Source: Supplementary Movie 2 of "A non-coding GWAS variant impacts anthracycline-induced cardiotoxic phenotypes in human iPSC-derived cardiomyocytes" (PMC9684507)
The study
The authors use cardiomyocytes made from human induced pluripotent stem cells to ask whether a single-nucleotide variant, rs28714259 (G major allele, A risk allele), affects how heart muscle cells respond to the anthracycline doxorubicin, with or without pretreatment with the glucocorticoid dexamethasone.

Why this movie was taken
It is one of six representative films of beating cell layers (G/G or A/A genotype; control, doxorubicin, or dexamethasone then doxorubicin). This one shows G/G cells 24 h after 1 µM doxorubicin, without dexamethasone; according to the methods, this group first received ethanol vehicle for 24 h. It is a single field in 10x phase contrast, at 37 °C and 5% CO2, with no fluorescent marker: grey levels are optical contrast only. The methods give a 5 ms acquisition interval over 15 s per field, converted to 12 frames per second; how the 216 frames of this file map onto real time is unsure. No clock or scale bar is described.

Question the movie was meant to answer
Do the cells contract under this condition, and if so, how strongly and how often?

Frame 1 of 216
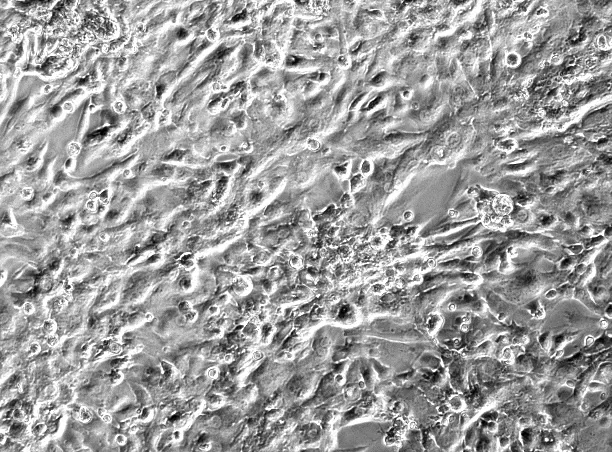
These G/G heart muscle cells form a crowded, attached sheet that should work as one electrically coupled tissue. In healthy iPSC-derived cardiomyocytes, spontaneous depolarisation spreads through gap junctions, calcium enters and triggers further release from the sarcoplasmic reticulum, and sarcomeres shorten, so neighbours tug on one another in rhythm. Doxorubicin can weaken this chain at several points: it poisons topoisomerase II, including the TOP2B of non-dividing cardiomyocytes, and it disturbs mitochondria, calcium handling and sarcomeres. Without dexamethasone, this layer shows the response to the drug without added glucocorticoid signalling; the movie asks how much beating survives.

After 24 h of drug, the sheet is stressed-looking but not destroyed. Many cells remain spread and elongated, often aligned with their neighbours, so adhesion and probably some mechanical continuity persist. Among them lie rounded, refractile bodies and coarse granular clusters, probably dying or detached cells and debris, while smooth patches mark either bare substrate or very thin, flat cells. Some of this roughness could predate treatment, since such cultures often contain debris and non-muscle cells, and there is no untreated layer here for comparison. Sarcomeres are not resolved, and a single frame cannot show whether the cells contract.

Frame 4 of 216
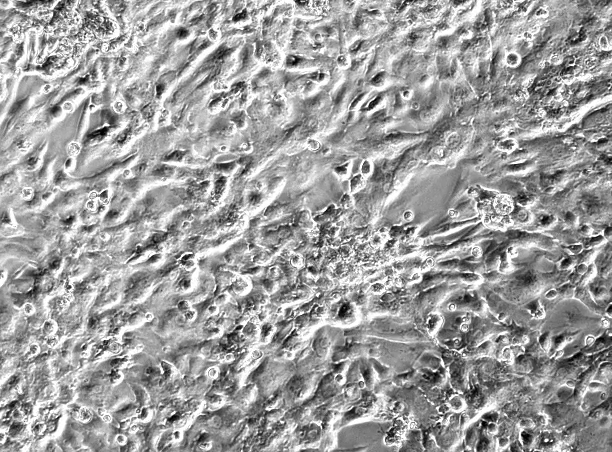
The sheet starts a beat, so excitation-contraction coupling survives 24 h of doxorubicin. The cells rest through frames 2 and 3; then at frame 4 about three-quarters of the layer shifts at once. The crowded granular zone near the middle deforms most obviously, but cells far from it move in the same frame, and each region is drawn in its own direction. Those different directions argue against drift or a jolt to the dish, which would carry everything the same way, and the image does not blur as a focus change would make it do.

So quick and widespread an onset suits an action potential that spreads through gap junctions, calcium release, and sarcomeres that then shorten in many cells together. It is far too fast for crawling or dying cells. The granular bodies are probably passive and ride on the myocytes beneath or beside them. The shifts are small, mostly a few per cent of a small rounded cell's width, partly because an attached sheet shortens against its substrate and neighbours. Smooth patches show no shortening of their own. Relaxation has yet to be seen.

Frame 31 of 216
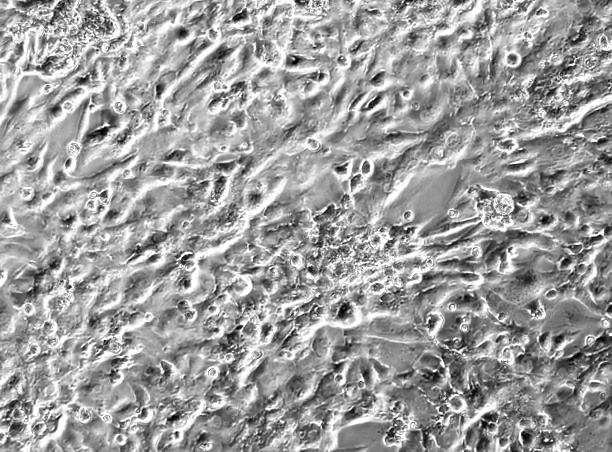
The heart muscle sheet now beats repeatedly, with full relaxation between beats. The first contraction peaks at frame 5 and the cells are back in place by frame 8, where they rest until frame 12. A stronger beat then sweeps the whole layer at frames 13 to 15, a much weaker one follows at frames 19 to 20, a medium one at frames 25 to 27, and at frame 31 the sheet is shortening again. Cells near the granular zone and far from it are pulled and released together, so the myocytes are still coupled well enough to share a rhythm.

In cardiomyocytes, relaxation follows when SERCA pumps calcium back into the sarcoplasmic reticulum and the sodium-calcium exchanger expels the rest, so crossbridges detach and stretched neighbours recoil. That return phase works here, and each beat is over in about three to five frames. The strong beat followed the longest rest and the weakest came only six frames after it. Probably the long rest let the reticulum refill, and the early beat found its release channels not yet recovered.

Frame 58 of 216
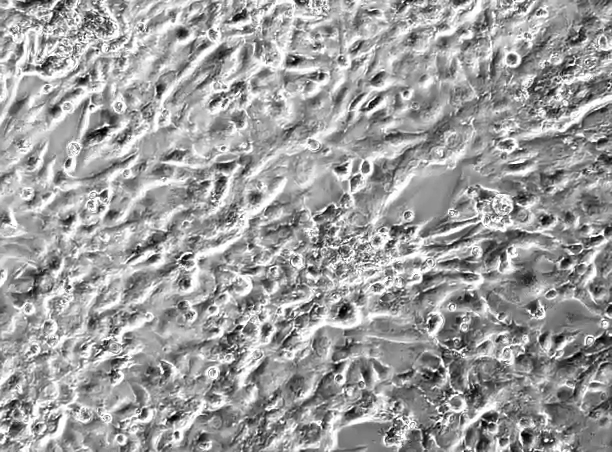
The sheet settles into a run of evenly spaced beats and then pauses. The contraction under way at frame 31 peaks at frame 32, and further beats peak at frames 38, 44 and 50, six frames apart, each moving nine-tenths or so of the layer. Their strength is middling and varies only moderately. After the last one the cells relax and lie still through about frame 57; at frame 58 some regions have begun to move again.

A spacing this regular points to one dominant pacemaker, probably a group of automatically firing myocytes whose impulse spreads through gap junctions. The pause could be a skipped or delayed firing, or an impulse that failed to conduct into this field; phase contrast cannot tell which. The return to the same resting positions after every beat shows that calcium is cleared and crossbridges release between beats, so the cells are not held in contracture. The granular zone and its ring-shaped neighbour move with the rest and are not a lone surviving patch. If playback is near 12 frames per second, the spacing is half a second, brisk for spontaneous beating.

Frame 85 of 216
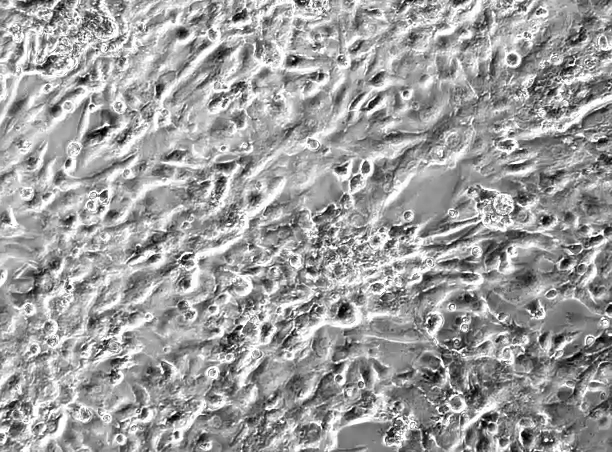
The pause ends in one of the strongest beats so far, and the rhythm then becomes uneven in strength. The contraction that started at frame 58 peaks at frame 60, when nearly every region is drawn in, including the dark-centred cell and the three-cell cluster near the granular zone. The next beat, near frame 66, is the feeblest yet: it moves only about seven-tenths of the layer, and the three-cell cluster stays in place. Beats of middling size follow at frames 72, 78 and 84, and at frame 85 the sheet is still contracted.

This repeats the earlier order of long rest, strong beat, weak early beat. In cardiac muscle, a beat soon after a large release tends to be small because release sites and the calcium beside them have not recovered, as modelled for alternating strong and weak beats in rat ventricular cells (PMC8539281). The same mechanism probably acts here, though incomplete recovery of the action potential, or failure to excite some cells, would also shrink the beat. That some regions drop out suggests recruitment, as well as force per cell, varies from beat to beat.

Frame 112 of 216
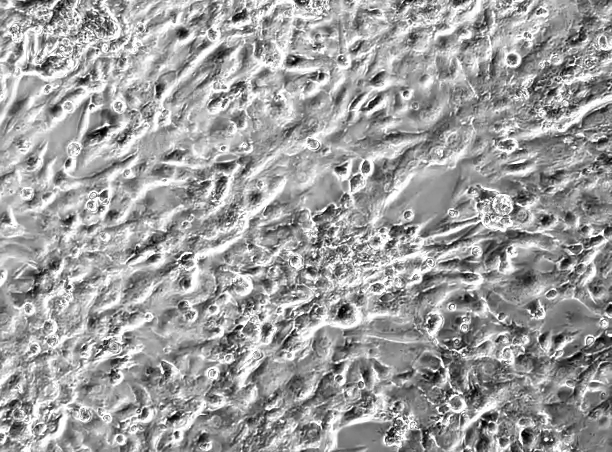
The sheet keeps beating, again with a pause that sets up a strong contraction. The cells relax from the beat seen at frame 85, rest until about frame 90, and then contract almost everywhere at frames 92 to 94. A small beat follows near frame 98, a larger one at frames 104 to 106, and another at frames 110 to 112, from which the cells are just relaxing at frame 112. The dark-centred cell and the three-cell cluster are pulled hard in the strong beat and barely in the small one.

This is the third time that the strongest beat comes after the longest rest and is followed by the weakest. Such a dependence on preceding rest supports a change in calcium release from beat to beat, since a simple fall in the number of living myocytes would weaken all beats alike. Once spacing returns to six frames, strength partly recovers. Doxorubicin can disturb calcium handling and could make this swing larger, but this film does not measure calcium and cannot show that cause.

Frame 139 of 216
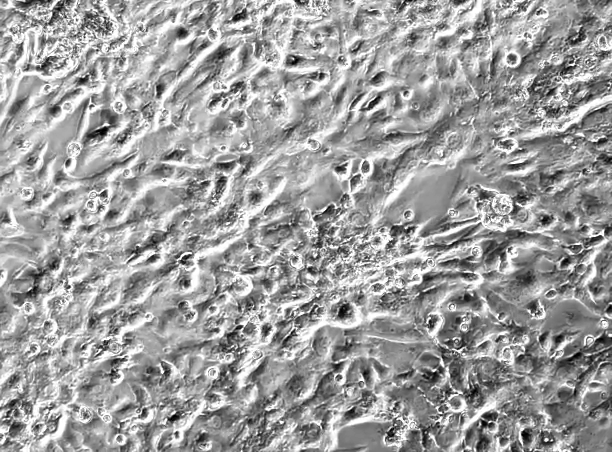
After resting at frames 114 to 116, the sheet gives one of its largest contractions. A few regions, about three in ten, start to move by frame 117, and by frame 119 virtually the whole layer is drawn in, with some places shifting by about a tenth of a small rounded cell's width. Relaxation is complete by about frame 123, the cells rest briefly, and beats of decreasing size follow at frames 127 to 130 and 133 to 136. By frame 139 every region is back at its resting position.

The early movement in some regions suggests that those cells are excited first or sit closest to where the impulse enters, but one frame is too coarse to trace a conduction path. The size of the beat shows that force and coupling are sufficient to engage neighbours across the field. This time the following beat is not feeble; it came about nine frames later instead of six, which fits the idea that calcium release needs that extra time to recover. The alternation of runs and pauses makes the rhythm irregular without being random.

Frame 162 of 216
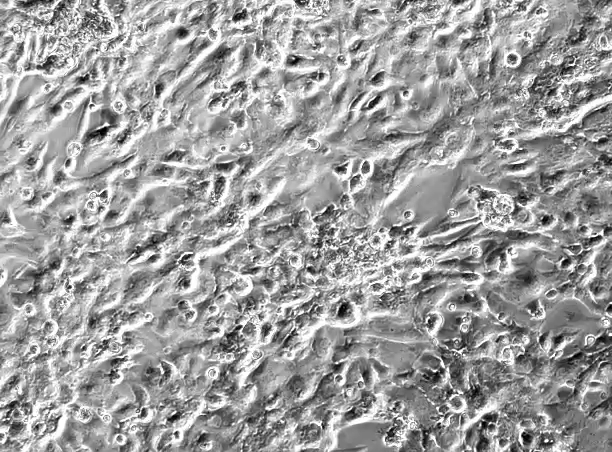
The sheet gives three even beats, pauses, and then contracts strongly. The beats peak at frames 141, 147 and 153, six frames apart and nearly equal in strength, and about 93% of the layer joins each one. The cells then rest from about frame 156. At frame 160 some regions stir, and by frame 162 every region is displaced, including cells far from the granular zone. Because neighbouring regions are drawn in different directions and sharpness does not change, this is shortening of many myocytes and not a focus jump.

Even spacing with even strength shows that calcium release and reuptake can hold a steady balance at this rate, at least for a few cycles. The pause upsets the balance: during the longer rest the sarcoplasmic reticulum probably loads more calcium and more release sites recover, so the beat at frame 162 is larger. Several places pull inward, among them the central granular zone, so force arises at many sites across the layer. What interrupts the pacemaker remains unknown; failed firing and blocked conduction would look alike here.

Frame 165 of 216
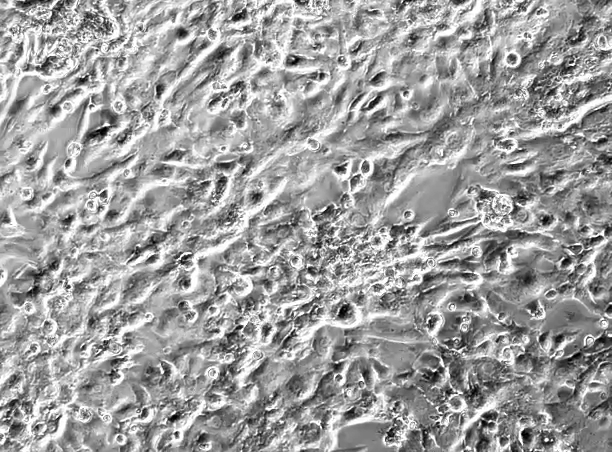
The sheet is relaxing from the strong contraction that peaked at frame 162. Across the layer the displacement falls to about three-quarters at frame 163 and a quarter at frame 164, and by frame 165 roughly half of the regions are back at rest while the others lag slightly. The change in the central granular zone over these frames is therefore mostly release, not a new pull, and it takes place together with release elsewhere.

Recoil needs SERCA and the sodium-calcium exchanger to bring calcium down quickly, so that crossbridges detach and stretched cells and adhesions spring back. Both the upstroke and the return are over within a few frames, so calcium removal still works in most of the beating cells after 24 h of doxorubicin. The lagging regions may hold myocytes with slower calcium clearance, or cells that are mechanically held by neighbours still relaxing; displacement alone cannot separate these. No region stays locked in the contracted position.

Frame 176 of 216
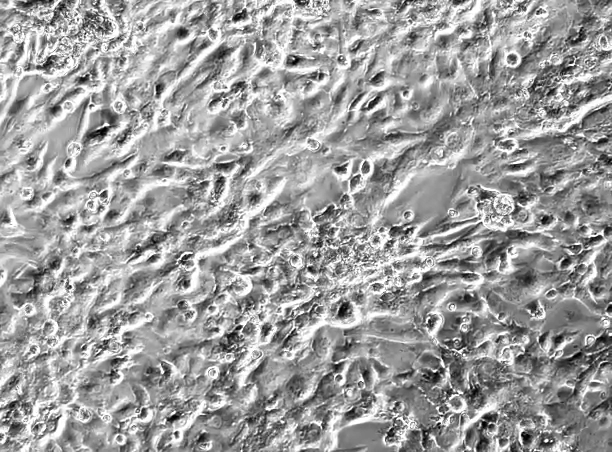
A feeble beat follows closely on the strong one, then the sheet rests and contracts strongly again. Around frames 167 to 169 the layer shortens by about a quarter as much as in the preceding beat, and the three-cell cluster and some other regions hardly move at all. The cells return by about frame 171 and lie still until frame 175. At frame 176 almost the whole layer is displaced within a single frame.

The sequence of strong beat, weak early beat, pause and strong beat has now recurred often enough to be a property of this sheet. It resembles what happens in heart muscle when a beat arrives before release channels and stores have recovered, and the rest that follows then restores or boosts the next release. The weak beat still appears in distant parts of the field, so the impulse itself probably travelled widely while calcium release was poor, although some cells may not have been excited. The early beat could come from the normal pacemaker or from a triggered release of calcium; voltage or calcium imaging would be needed to tell.

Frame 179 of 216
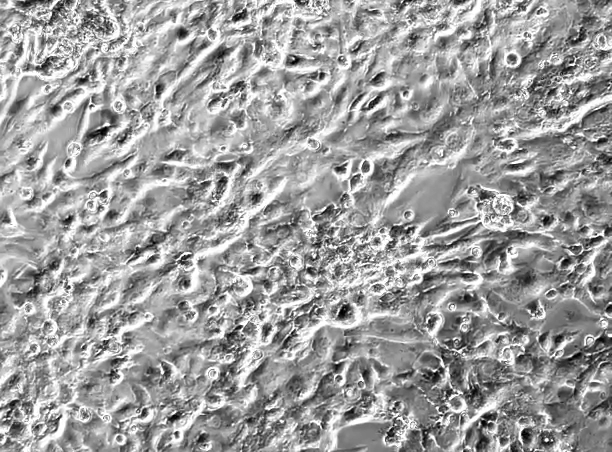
The sheet holds its strong contraction and then lets go. Shortening that was already large at frame 176 peaks at frame 177 and stays almost as great at frame 178, with about 98% of the layer displaced. By frame 179 the typical region is most of the way back, though many have not fully settled. The ring-shaped bodies standing out in the central granular zone are carried by this movement, and the dark-centred cell and three-cell cluster beside it are pulled along as well.

A contraction that is shared by almost all regions and held for about three frames means that many myocytes shorten together, which needs working electrical coupling and a calcium rise large enough to activate the sarcomeres. The gap from the feeble beat before it was about nine frames, longer than the usual six, so fuller recovery of calcium release probably explains its strength. The quick release shows that the drug has not locked these cells in contracture.

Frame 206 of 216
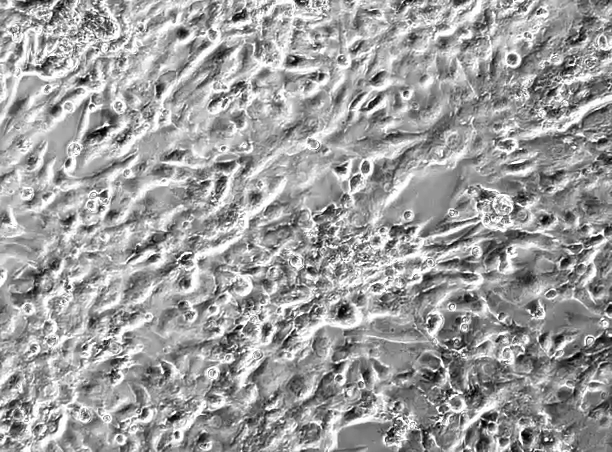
The sheet finishes relaxing and then beats four more times, with its familiar changes in strength. By about frame 181 the cells are back at rest. Two medium beats follow at frames 183 to 186 and 190 to 192, the cells lie still at frames 195 to 198, and a strong beat then draws in the whole layer at frames 199 to 201. A weak one comes six frames later, near frame 205, and is fading at frame 206.

The pause, the strong beat and the feeble early beat again follow in that order. Over all beats so far, those that begin eight or nine frames after the previous one are on average nearly twice as strong as those that begin after six, so rest interval is the best guide to strength here. This is how cardiac muscle behaves when each contraction depends on how far calcium release has recovered. The sheet shows no progressive loss of strength through the film: late strong beats match the early ones. Cells stay attached throughout, and the granular zone and its neighbours move with the rest.

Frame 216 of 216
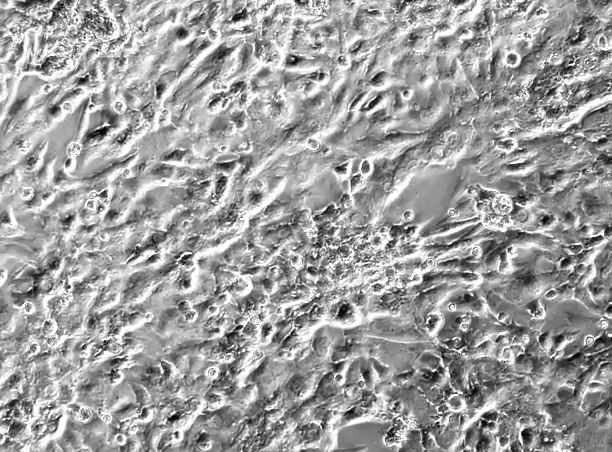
The sheet relaxes from the weak beat, contracts once more and ends the film at rest. The cells settle by about frame 208, then about nine-tenths of the layer shortens at frame 211, stays short at frame 212 and is mostly released by frame 213; by frame 216 nearly every region is back in place. Strength has recovered to a middling level after the feeble beat before it, much as it did after earlier weak beats.

This makes 31 contractions in the film, on average one every seven frames. Most gaps are six or seven frames and some are eight or nine, so a fairly fast basic rhythm is interrupted by repeated pauses. These G/G cells therefore still contract together 24 h after doxorubicin, with working excitation, calcium release, shortening and relaxation. What looks disturbed is the evenness of rhythm and strength. Unstable pacemaking, variable conduction and incomplete recovery of calcium release could each contribute, and this film alone cannot attribute any of them to the drug.

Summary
In healthy iPSC-derived cardiomyocytes, depolarisation spreads through gap junctions, calcium rises, sarcomeres shorten, and calcium removal lets them relax, so a coupled sheet moves together. Here, 24 h after doxorubicin, the G/G layer still does this: it beats 31 times from frame 1 to 216 and returns to rest between beats. Strong beats, such as those peaking at frames 14, 60, 93, 119, 162, 177 and 200, draw in virtually every textured region, from the central granular zone to the edges of the field, in different local directions. Each beat lasts about three to five frames. Most begin six or seven frames after the last, but pauses stretch some gaps to eight or nine, and the beat after a pause is usually the strongest. The next one, if it comes early, is feeble, as near frames 20, 66, 98, 167 and 205, and some regions then hardly move. Rounded bodies and granular clusters are carried along passively, probably by myocytes beneath or beside them, while smooth patches show no shortening of their own. Strong beats are as large late in the film as early.

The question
Yes, the cells contract, and they do so together. Strength varies about fivefold between the weakest and strongest beats; even strong ones shift most regions by only a few per cent of a small rounded cell's width, and some by about a tenth. If 216 frames cover 15 to 18 s, the rate is roughly 105 to 125 per minute, with gaps varying by about 18% of their mean. The untreated G/G film shows six beats, about 25 frames apart and each lasting about ten frames, or roughly 25 to 30 per minute on the same assumption. The treated sheet's beats thus look faster, briefer and far more variable in strength, though strong ones are not smaller in displacement. Different playback scaling of the two files could account for part of the rate and duration difference, but not for the swing in strength. A faster rate fits earlier work in which anthracyclines raised the beating rate of iPSC-derived cardiomyocytes while lowering amplitude (PMC7956936). With one field per condition, neither a drug effect nor a genotype effect is established.

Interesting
1. Beat strength follows the preceding rest: beats after eight or nine frames are nearly twice as strong as those after six. Recovery of calcium release sites and stores probably sets strength, as modelled for alternating beats in rat ventricular cells (PMC8539281). Sure of the pattern, moderately sure of the cause. Calcium imaging under paced beats with single early or delayed stimuli, with caffeine to test store content, would check it.

2. The pauses recur every two to seven beats. They could be missed pacemaker firing or blocked conduction into the field. Sure that they occur, unsure why. Wide-field voltage imaging would separate the two, because block leaves beating elsewhere in the dish. The dexamethasone-pretreated G/G film has steadier spacing (about 8% variation), which makes protection of rhythm worth testing in replicate fields, not a conclusion from one.

3. Rounded bodies and granular clusters lie in a sheet that still beats as one, and the untreated G/G field contains such bodies too. They are therefore weak evidence of drug-induced death, and coupling outlasts whatever cell loss there is. Fairly sure of the coupling, unsure about viability. A death dye with troponin T and connexin 43 staining of the same field would show which cells are dying and which carry the beat.

